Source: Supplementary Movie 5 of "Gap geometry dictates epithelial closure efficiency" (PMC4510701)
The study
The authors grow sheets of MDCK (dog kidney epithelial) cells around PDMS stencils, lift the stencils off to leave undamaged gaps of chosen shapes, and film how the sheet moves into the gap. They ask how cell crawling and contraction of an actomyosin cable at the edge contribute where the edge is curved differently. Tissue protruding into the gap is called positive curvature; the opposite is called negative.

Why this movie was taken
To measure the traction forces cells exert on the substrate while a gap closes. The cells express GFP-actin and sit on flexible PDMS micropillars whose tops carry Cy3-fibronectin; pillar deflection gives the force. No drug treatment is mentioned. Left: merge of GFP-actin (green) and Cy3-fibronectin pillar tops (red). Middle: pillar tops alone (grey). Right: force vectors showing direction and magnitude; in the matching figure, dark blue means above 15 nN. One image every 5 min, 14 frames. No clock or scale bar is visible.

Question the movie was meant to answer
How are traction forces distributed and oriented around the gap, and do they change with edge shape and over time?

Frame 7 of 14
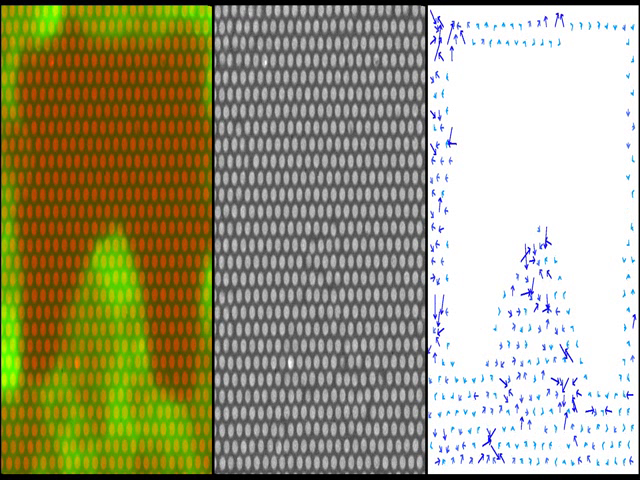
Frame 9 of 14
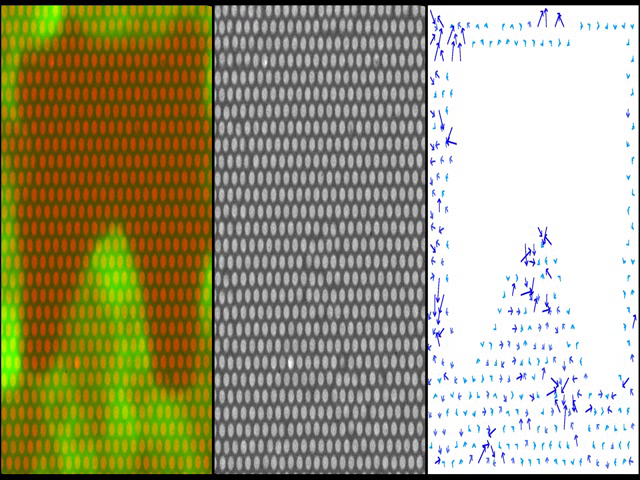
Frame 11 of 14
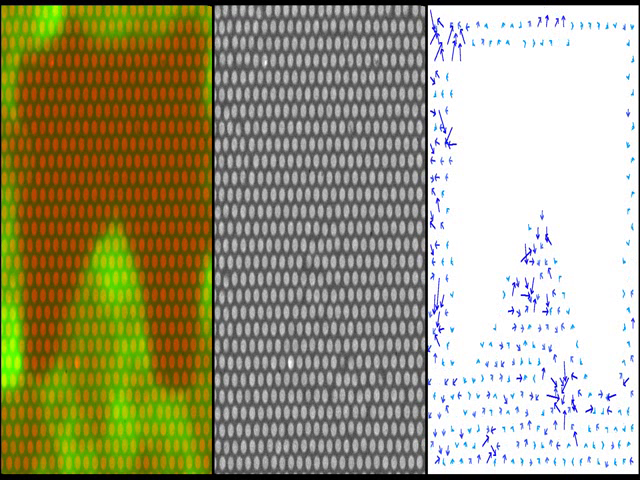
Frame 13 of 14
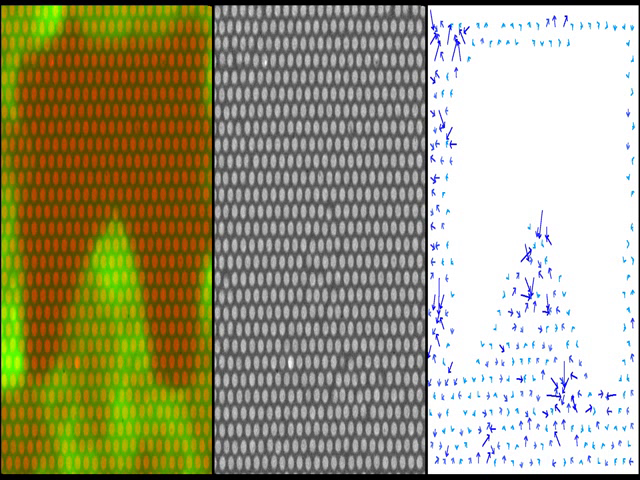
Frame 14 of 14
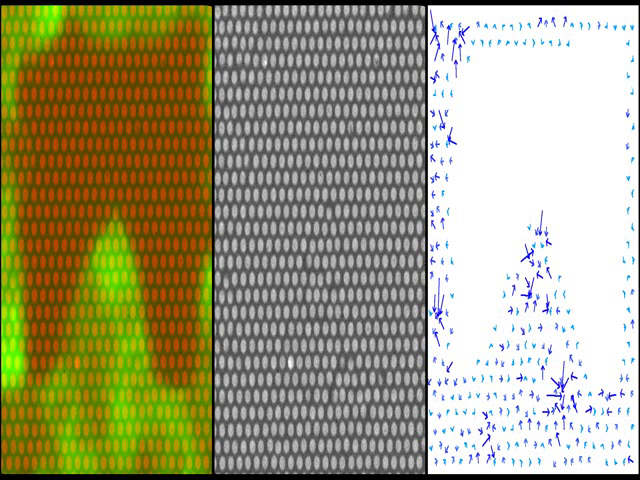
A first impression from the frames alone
A star-shaped convergence of traction grows and persists at one foot of the tongue. Seen: strong pulls at this foot are mixed and opposing early on. From about frame 7 they point increasingly to one small spot, and by frames 13-14 they form a compact star among the largest forces in the field. The spot is behind the edge and barely moves while the tip creeps forward. The background describes forces by edge curvature, and an interior sink is not part of that. Inference: one or two strongly contractile cells, an apical or basal actomyosin node, or the start of an extrusion or division could form it. It could also be where an unresolved cable from the recess is anchored.

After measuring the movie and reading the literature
A growing inward-pulling spot behind the gap edge
In one filmed gap, a cell-sized patch at one foot of the advancing tissue tongue pulled increasingly inward on the surface beneath it for about an hour, but other patches in the same sheet did much the same, so an ordinary strongly contracting cell is the likeliest, untested, cause.

What could not be tested comes first. There is one focus, at one of two feet, in one gap. The only other force movie opened is too noisy to show whether it recurs (0 of 1). Cell outlines, myosin and perturbations are missing, so cause and mechanism are untested.

The convergence itself is real. I measured the pillars rather than the arrows, which are stretched by the squeezed panel. Pillars in the empty gap moved at most 0.048 um. Around a nearly fixed point at the right foot, mean inward deflection doubled from 0.112 to 0.229 um over 14 frames, while the net force fell from 33% to 11% of the total. Late, 15 of 18 pillars point inward, and a second way of setting rest positions gives the same rise.

Several measurements limit it. A weaker focus exists from frame 1, and neither frame 1 nor frame 7 beats the 95th percentile of shuffled maps; frame 14 beats the 99th. The growth alone is borderline (0.113 um against a 95% limit of 0.112 in fully sampled windows), and the top-left corner grew more (0.168). Two pillars carry most of the growth; without them it is 0.119 to 0.172 um, and the inner 6 um does not change. Comparable foci occur at the left wall, the top-left corner and, briefly, deep in the lower tissue. The first reader's own refutation test is therefore partly met.

The likeliest cause is one strongly contracting cell or a tight pair, because the patch is cell-sized, stationary and pulled from its rim. This is inference. No rounding or extrusion is seen, and actin does not clearly change.

An anchor for the neighbouring actin cable is less likely. The main star pillar follows the dipole I matched to Fig. 3f (0.98 and -0.98), but 8 of 175 moving components follow both dipole pillars at 0.9 or better, and 5 of these lie 22-87 um away.

The main pillar is 17-18 um behind the edge and deflects 0.76 um, about twice the stronger dipole pillar at that time (0.36). I do not give it a firm force: Fig. 3f as a ruler suggests about 84 nN, the drawn arrow scale about 20.

The source displays these vectors in Movie 5 but boxes the recess just beside the star in Fig. 3 and does not describe it. The nearest paper opened, PMC6110746, already reports strong local traction 2-6 layers behind an edge. What remains new is a single pillar-resolved example.

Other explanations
1) Back anchor of the recess actin cable, about 15%. For: the main star pillar correlates 0.98 and -0.98 with the two pillars I matched to the published Fig. 3f dipole; in Movie 2 actin fibres fan back from concave corners. Against: among 175 moving components, 8 track both dipole pillars at |r|>=0.9, and 5 of those 8 lie 22-87 um from the star, one at r=0.98/-0.97 on the far left wall; in frame-to-frame changes the star ranks first for one dipole pillar but only tenth for the other. Synchrony is therefore not specific. Also the centre is 14-15 um behind the edge, with edge-side pillars pulled away from the gap. 2) Start of extrusion, about 5%: extrusion raises inward traction in MDCK (PMC7810754), but no cell leaves before the film ends. 3) Division or rounding, about 2%: no rounded actin-bright cell appears at this spot. 4) Artefact, about 5%: cell-free pillars are still and two references agree; sticking or mis-centring of the two dominant pillars is not excluded, though both move gradually. 5) Chance arrangement of strong bulk pillars, about 3-5%: growth alone is borderline.

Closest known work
Nearest: PMC6110746 (passages opened): in wounded epithelial sheets, high-traction regions are more frequent 2-6 layers behind prospective leader cells. Same: local strong traction behind a free edge. Differs: it concerns leader emergence, not one cell-sized, balanced, convergent spot at the foot of a tongue. What is left as new is only this single, time-resolved example at pillar resolution. PMC4510701 (source, opened): same data, edge forces by curvature only. PMC7810754 (passages opened): extruding MDCK cells show increased inward traction; differs in that a cell is dying. PMC4309897 (passages opened): gap traction is maximal within about 10 um of the edge; no interior focus in the passages read. PMC12527913 (passages opened): curvature-dependent closure modes; no traction focus in the passages read. PMC13404738 and PMC11001887: search abstracts only.

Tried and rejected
Drift or lattice artefact: two references agree. Squeezed-display artefact: the star persists in corrected geometry. Sudden onset at frame 7: a weaker focus exists from frame 1. Gap-wide rise: outside the star 0.122 to 0.131 um, in the star 0.213 to 0.312. Special synchrony with the recess dipole: not specific. My earlier claim of forces above the paper's maxima: withdrawn, scale conflict. Independent check by automatic arrow length: failed, because touching, overlapping arrows broke the segmentation (correlation only 0.50). Unique to the foot: comparable foci elsewhere. Mirror foot: no focus. Actin build-up: none clear.

